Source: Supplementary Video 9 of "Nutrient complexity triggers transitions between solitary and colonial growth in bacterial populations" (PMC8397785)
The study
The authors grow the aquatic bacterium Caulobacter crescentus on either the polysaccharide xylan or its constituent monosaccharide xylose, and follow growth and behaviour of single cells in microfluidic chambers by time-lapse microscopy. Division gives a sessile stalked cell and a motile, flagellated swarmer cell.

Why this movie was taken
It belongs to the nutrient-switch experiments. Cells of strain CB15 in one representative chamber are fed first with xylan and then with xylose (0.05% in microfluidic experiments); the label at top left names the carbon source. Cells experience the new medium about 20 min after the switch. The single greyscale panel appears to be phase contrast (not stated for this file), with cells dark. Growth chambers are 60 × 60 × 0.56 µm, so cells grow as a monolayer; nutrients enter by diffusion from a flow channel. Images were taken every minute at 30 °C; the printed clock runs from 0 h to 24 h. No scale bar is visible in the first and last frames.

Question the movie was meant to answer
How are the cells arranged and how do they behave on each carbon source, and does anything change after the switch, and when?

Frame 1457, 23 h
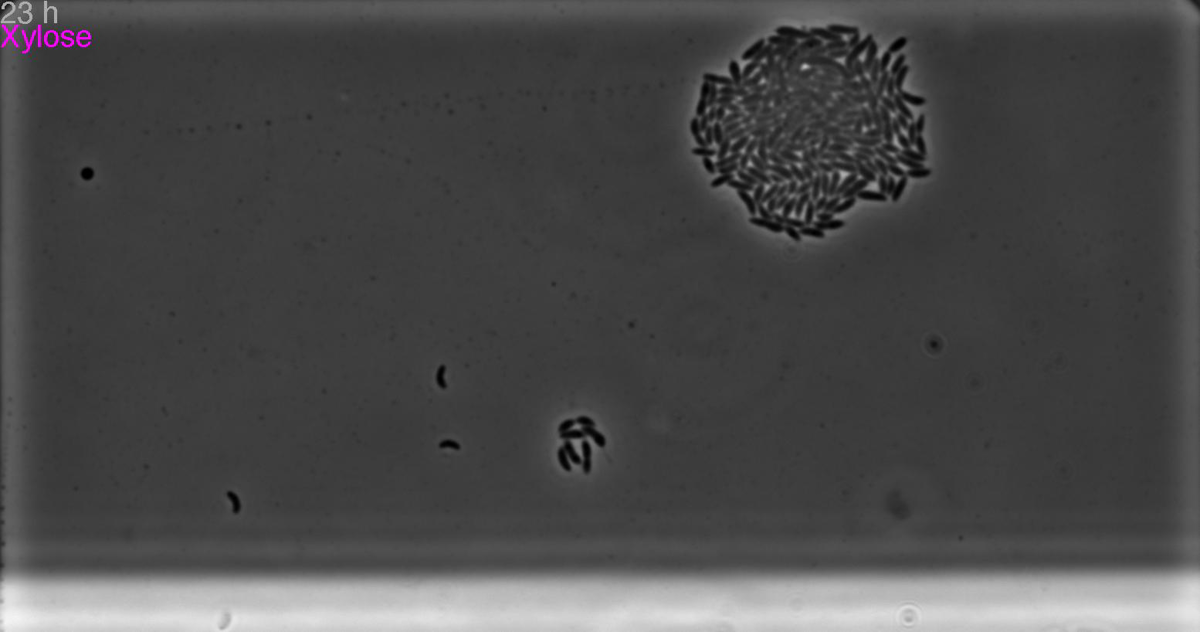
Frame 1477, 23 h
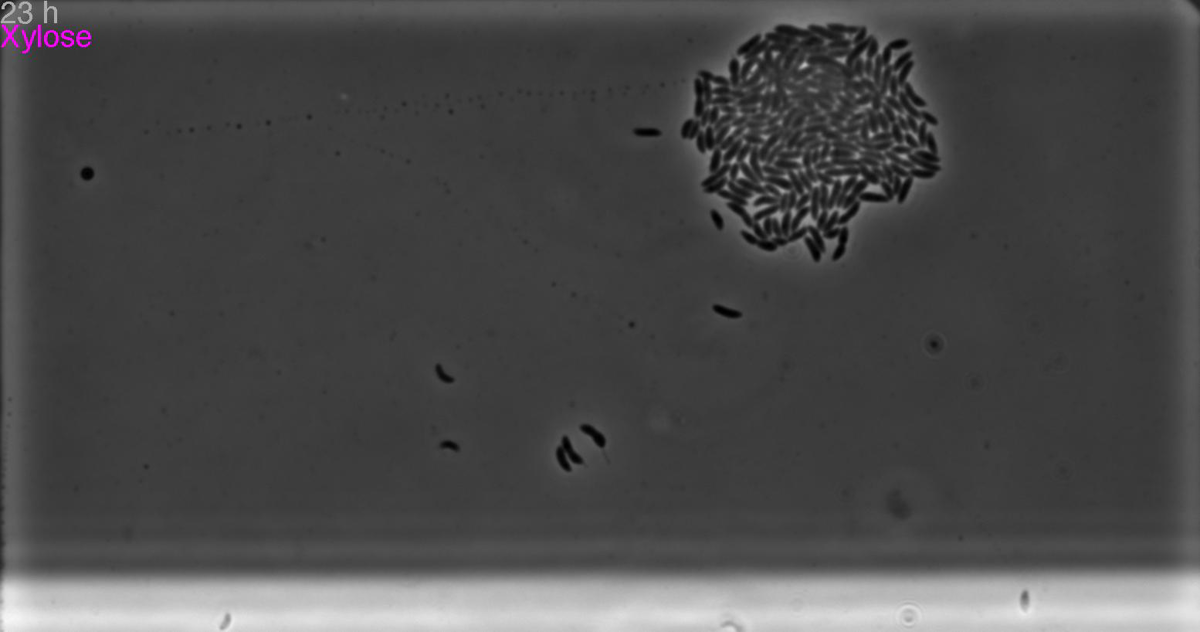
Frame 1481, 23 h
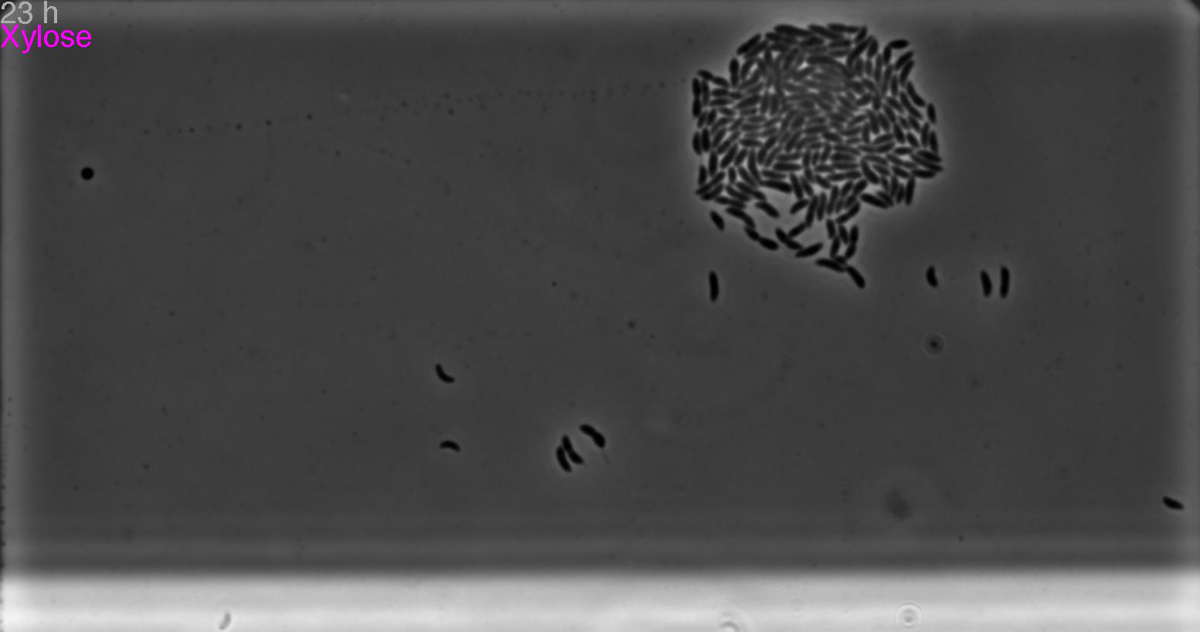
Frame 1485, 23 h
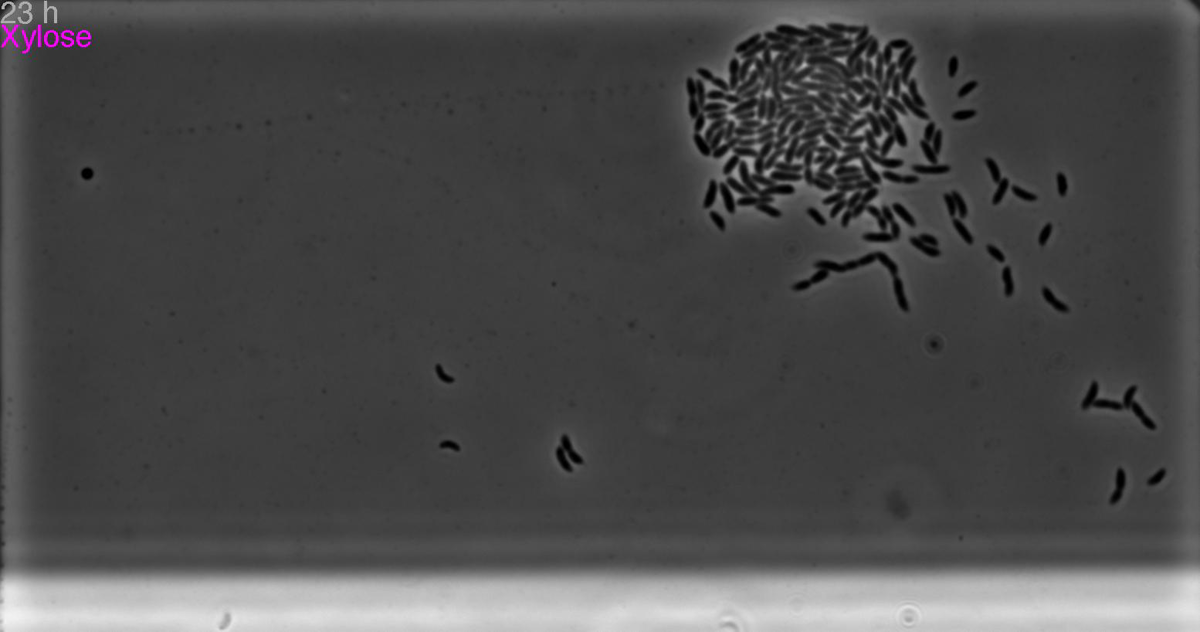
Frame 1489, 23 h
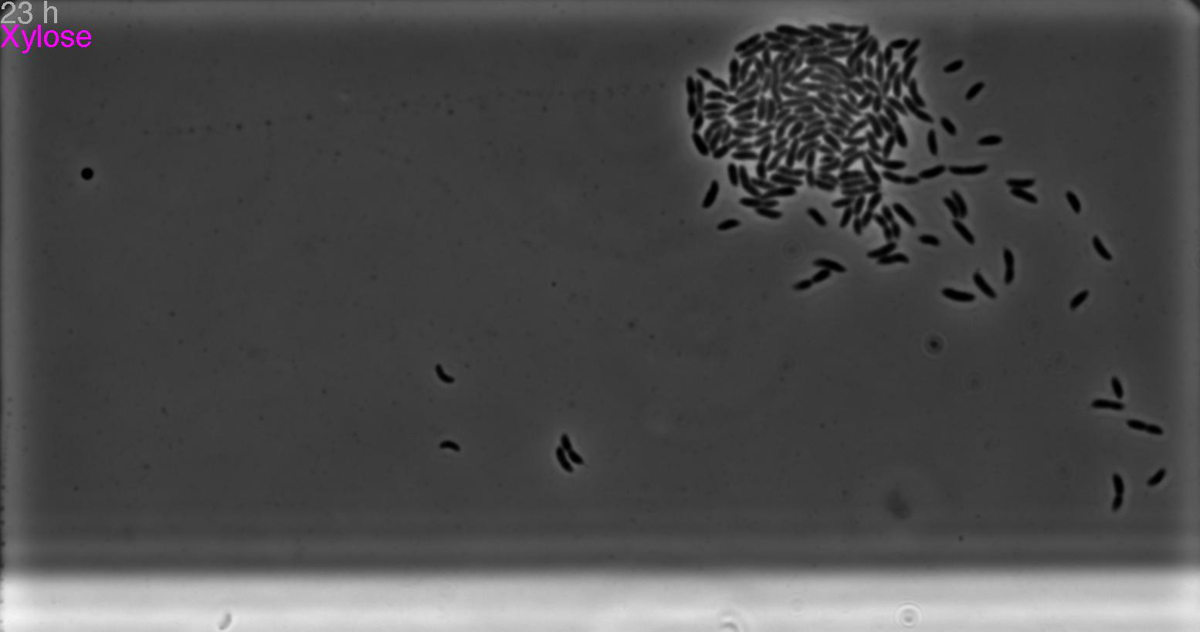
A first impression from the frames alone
The whole colony loosens after the switch, including cells that do not leave. Just before dispersal the colony centre is tightly packed, with pale, indistinct cells. From frame 1477 onward interior cells become darker and individually resolved, and small gaps open between them. The left and upper borders hardly move although many cells have left the lower and right sides. The notes treat dispersal as loss at one flank while the rest stays packed, but the frames suggest a colony-wide fall in packing. Inference: a shared cohesive factor (matrix, polar contacts, growth pressure held by a rim) may relax everywhere, with only cells next to open space able to escape. Alternatively, departure at the rim may relieve pressure and let tilted interior cells settle flat. Weaker phase-contrast shading in a less dense group could produce part of the change.

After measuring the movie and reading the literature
Sugar switch loosens a colony's crowded interior
In one filmed Caulobacter colony, about 50 minutes after the food label changed from xylan to xylose, cells buried inside began to move, spread and show as separate flat rods within minutes of the first cells leaving the edge; half an hour later everything stopped moving, so a mechanical disturbance of the chamber is not excluded.

On xylan, Caulobacter daughters stay together and this colony grows into a crowded disc. Before dispersal its centre looks pale, with short, indistinct cells. The first reader saw the interior darken and open after the switch to xylose, and proposed a loss of cohesion everywhere.

What cannot be shown comes first. No second xylan-to-xylose movie is supplied, so the event rests on one colony. The test that would favour a shared loss of cohesion, interior loosening ahead of the rim, came out against it: none of 40 interior tiles changes before the first free cells at frame 1474. A fall in cell density is not established; the upper-left patch shows none. The topmost band barely changes in 6 of 8 tiles.

The loosening itself is real. Up to 1471 the interior expands slowly, by growth. At 1474-1477 all four sampled regions expand about four to six times faster and cells change places so much that successive images lose resemblance. Of 40 interior tiles, 36 begin to change at 1474-1480. Deep gaps rise from 4% to about 22%. Focus adds contrast during the event, but once edge position and channel brightness are back, interior texture is still almost doubled.

In fluorescence, gaps also open after xylan is replaced by no carbon, within 16-24 min and at all depths, although the core cell count does not fall. The one xylan-to-xylan movie shows no step. This supports a link to losing xylan, but it is a different switch.

I favour loosened cohesion at about 45%, because distant regions respond together when only a few cells have left. Passive release of pressure remains possible. So does a mechanical event: near frame 1501 both colony and free cells stop moving as a transient optical shift ends, and some long-still cells had shifted before the label. Neither is expected from cohesion loss alone. The mock switches argue against a mechanical cause in general, not in this chamber. Adhesion, pressure, cell tilt and motility are all untested.

The paper plots this movie as falling density in a fixed rectangle, and Fig. 5b shows a gapped colony. What I read does not separate leaving from loosening. In V. cholerae the remaining biofilm compresses while some regions turn fluid-like; the outward spread seen here in one colony is the only new part. Next: minute-by-minute fluorescence, chamber-height markers, and pilus, holdfast and flagellar mutants.

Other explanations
1) Passive release: departures at the open lower flank relieve growth pressure and the interior decompresses. About 20%. For: first leavers at 1474, most tiles 3-6 min later; displacement mainly towards the open lower side. Against: only a few cells had left when all four regions expanded at 1474-1477.
2) Mechanical event (flow or pressure change lifts the roof, then clamps it). About 28% for the sharp 1474-1500 time course. For: motion window roughly matches a shift of edge and channel brightness; colony and free cells stop together (76-87% of 23-25 assigned objects move <3 px at 1501-1507, though this set includes long-stuck cells); long-still cells also shifted near 1402-1411 before the label. Against: motion starts before the optical shift; ~50 min after the label; the paper's mock switches (n=10 chambers) keep rising in density; S11 shows no step; gaps persist about 2 h in S13.
3) Phase shading or focus alone. About 5%: explains part of the 1480-1498 contrast, not the motion, matched-focus change or S13.
4) Smaller cell footprints on starvation in S13: cannot tell. Median area 167-182 px at 171-172 and 145-156 after, but 151-156 already at 165-168.

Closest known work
PMC8397785 (opened): the source; same event as a density fall and, in Fig. 5b, a visibly gapped colony.
PMC11627390 (opened, passages): nearest mechanical result. V. cholerae dispersal starts at the periphery, the remaining biofilm compresses toward the core, and some regions become fluid-like with outward motion of internal cells. Same: rim leaves first, interior cells move outward. Differs: here 4 of 4 sampled interior regions of one confined colony expand and gaps open. That contrast is all that is left as new.
PMC11493405 (opened, passages): V. cyclitrophicus switched from alginate to digested alginate disperses; interior packing not treated in the passages read.
PMC9851616 (opened, passages): Caulobacter eDNA-stimulated dispersal; no interior loosening in the passages read.
PMC8445170 (opened; word search for loosening gave no match): lactate-induced meningococcal dispersal.
PMC11238424 and PMC12106844 (abstracts only): bacterial glass at rising density; interior cells made vertical by mechanical constraint.

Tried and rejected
Pure artefact: not supported (matched focus, motion, fluorescence). Interior loosening before rim departure: 0 of 40 tiles. Fall in cell density across the colony: not established, and upper-left and S13 core counts speak against it. Texture rise at 1399-1411 before the label: confounded by focus. Spectral spacing (12.6 to 14.1 px in a deep patch, but falling then rising in the core patch, with unstable peaks) not relied on. Depth zones from moving masks replaced by a fixed 1471 mask. Footprint shrinkage in S13: not established. S1: colonies too small.

